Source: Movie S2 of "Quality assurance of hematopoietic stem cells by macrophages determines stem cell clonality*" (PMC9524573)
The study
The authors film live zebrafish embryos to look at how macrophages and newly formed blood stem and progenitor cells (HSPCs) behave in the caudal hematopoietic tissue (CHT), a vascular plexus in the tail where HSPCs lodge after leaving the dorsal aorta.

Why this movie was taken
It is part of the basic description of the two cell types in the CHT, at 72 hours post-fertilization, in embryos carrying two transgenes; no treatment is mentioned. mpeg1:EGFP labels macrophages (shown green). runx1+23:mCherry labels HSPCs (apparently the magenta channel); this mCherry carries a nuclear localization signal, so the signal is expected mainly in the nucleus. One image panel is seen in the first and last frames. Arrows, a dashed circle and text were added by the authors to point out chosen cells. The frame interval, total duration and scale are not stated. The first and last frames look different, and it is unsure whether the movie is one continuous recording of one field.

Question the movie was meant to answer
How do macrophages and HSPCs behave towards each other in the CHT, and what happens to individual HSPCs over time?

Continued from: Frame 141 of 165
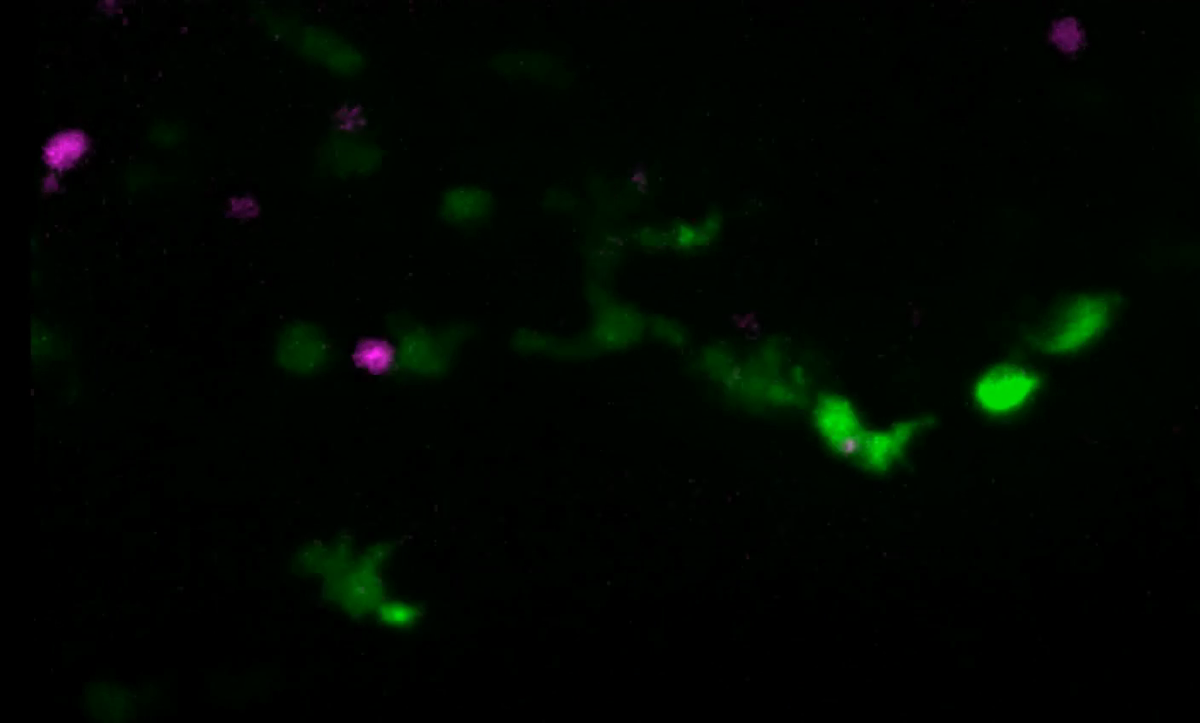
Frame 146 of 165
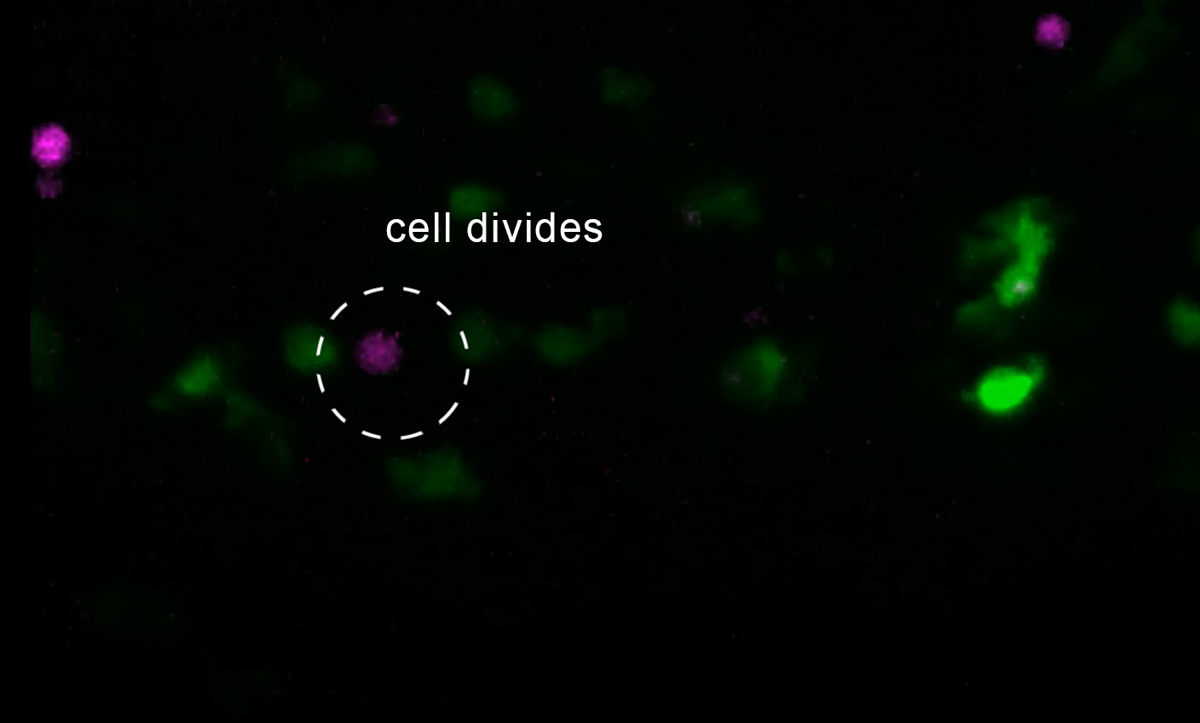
The groomed HSPC is alive and may be preparing to divide, as the authors now announce, though its mCherry signal is still one body. A macrophage curls under it and briefly overlaps its edge, then EGFP masses gather on its other side and partly disperse, leaving one macrophage close by. From that handling onward the HSPC holds its place and its mCherry falls by about a third or more, while its outline stays within its usual size. Nuclear envelope breakdown, releasing the nuclear-localized mCherry into a thin rim of cytoplasm, could do this; a change of depth could too, and the contact need not have triggered it.

The macrophage carrying the bite crawls quickly up to the rounded macrophage that took in the "doomed" HSPC, presses against it, then passes beyond and spreads. The mCherry spot travels with it through every shape, making internal cargo very likely and showing no visible handover. The faint patch left behind stays put, supporting the view that it was never eaten.

In the lodged row, the bright HSPC and its small neighbour persist, while a dimmer HSPC fades with no macrophage clearly on it.

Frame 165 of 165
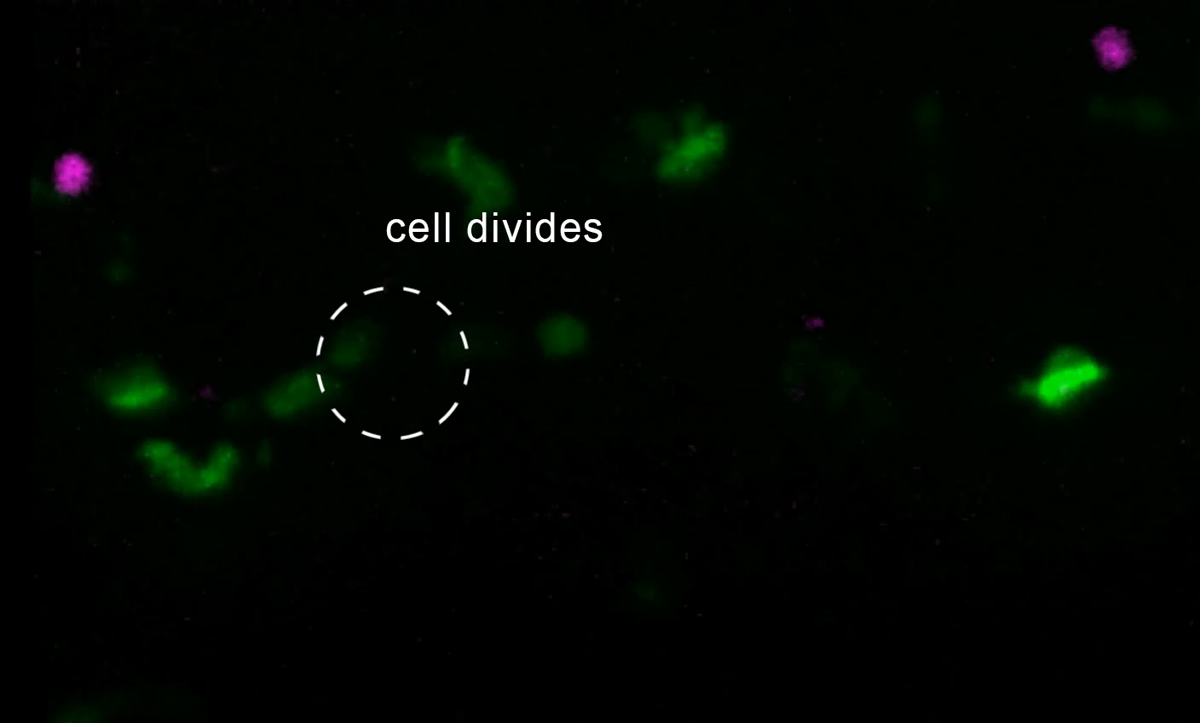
The groomed HSPC divides, so losing a piece to a macrophage did not prevent proliferation. Its dim mCherry signal first brightens and tightens, briefly with a faint patch beside it, as a macrophage curls against its other side. Then the single body lengthens into a touching pair and, within one frame, into two separate bodies of similar size and brightness, each about half the parent's area and about one nuclear width apart. The direct split makes a second cell drifting into focus unlikely. Chromosome separation with nuclear mCherry gathering again in each daughter would produce this pair.

The daughters part to about two nuclear widths. Macrophages flank and briefly overlap both; one daughter fades against a macrophage while the other shrinks from view apart from any, and both are gone soon after. Neither leaves clear mCherry inside a macrophage, so they more likely moved out of the imaged depth than were eaten, though this is least certain for the first.

The macrophage carrying the bite rounds up with its mCherry spot still inside, then can no longer be followed. The macrophage that digested the "doomed" HSPC finally extends a process and shifts by about a nuclear width, so it had paused, not died. Two bright HSPCs far from this site remain whole, but the small neighbour is no longer visible.

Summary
In the CHT, mpeg1:EGFP macrophages patrol a plexus where runx1+23:mCherry HSPCs lodge, and most meetings end without visible uptake. Frames 1–7 show brief passes beside intact HSPCs. From frame 8 one macrophage holds the HSPC the authors call "doomed". It lies inside the macrophage outline at frames 30–32, loses nearly half its mCherry between frames 45 and 46, and is carried inward as a dim remnant by frame 60. A remnant with about a third of the original signal travels with the macrophage at frames 68–99, then falls to background by about frame 102. The macrophage afterwards stays rounded and nearly still until the last frames. This fits phagocytosis with staged digestion.

A second HSPC is pressed by a macrophage at frames 100–105, released, then engaged again by frame 119. By frame 129 it lies whole beside a macrophage carrying a small mCherry spot, which travels with that macrophage to about frame 152. The HSPC stays flanked by other macrophages, dims from frame 142, brightens again, and splits into two half-sized bodies at frames 156–157. Both are gone by frame 162. The frame interval is not stated, and the authors hold or replay frames 9–27, 76–96 and 120–128, so durations are unknown.

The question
The movie answers partly. Macrophages inspect many HSPCs and treat them differently: most are left whole, one is very probably engulfed and digested (frames 8–102), and one loses a small piece, survives (frames 120–141) and divides (frames 156–157). Internal cargo is well supported because the spots follow the moving macrophages. The pinching-off is not seen, and one view with dim signals cannot exclude changes of depth or misassigned cells. Death of the "doomed" HSPC before capture is not shown; in a companion movie the authors describe a doomed HSPC that takes up a death dye only once fully engulfed. With one followed example of each outcome and no perturbation, the movie cannot give frequencies, identify the deciding signal, or show that grooming causes division.

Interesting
1. The bite is about as bright as its donor's nucleus, although the reporter is nuclear-localized (frames 129–143). The piece could hold concentrated cytoplasmic mCherry or a nuclear fragment, yet the donor keeps a full-sized nucleus and divides. Internal cargo is likely; its origin is unknown. Separate membrane, cytoplasmic and chromatin labels in HSPCs would distinguish these.

2. The "doomed" HSPC loses mCherry in steps: a sharp drop at frames 45–46, a plateau at frames 68–99, then loss within about three frames, after which its macrophage parks. Late phagosome maturation may be a switch rather than a slow decline, and a large meal may suspend patrol. I am moderately confident, since depth changes hid the remnant at frames 61–63. A lysosomal or pH-sensitive reporter, filmed in 3D at known intervals, would test it.

3. The groomed HSPC draws repeated contact, and other macrophages flank it before and after the bite while many HSPCs are left alone (frames 100–146). It may display a persistent surface signal. Later work reports that surface Calreticulin on HSPCs invites macrophage contact, that B2m limits engulfment, and that HSPCs with low oxidative stress go on dividing after contact (PMC12012832); none of these is labelled here. Stress and cell-cycle reporters in HSPCs, followed before contact, could test this; candidate signals could then be masked or deleted in mosaic HSPCs.

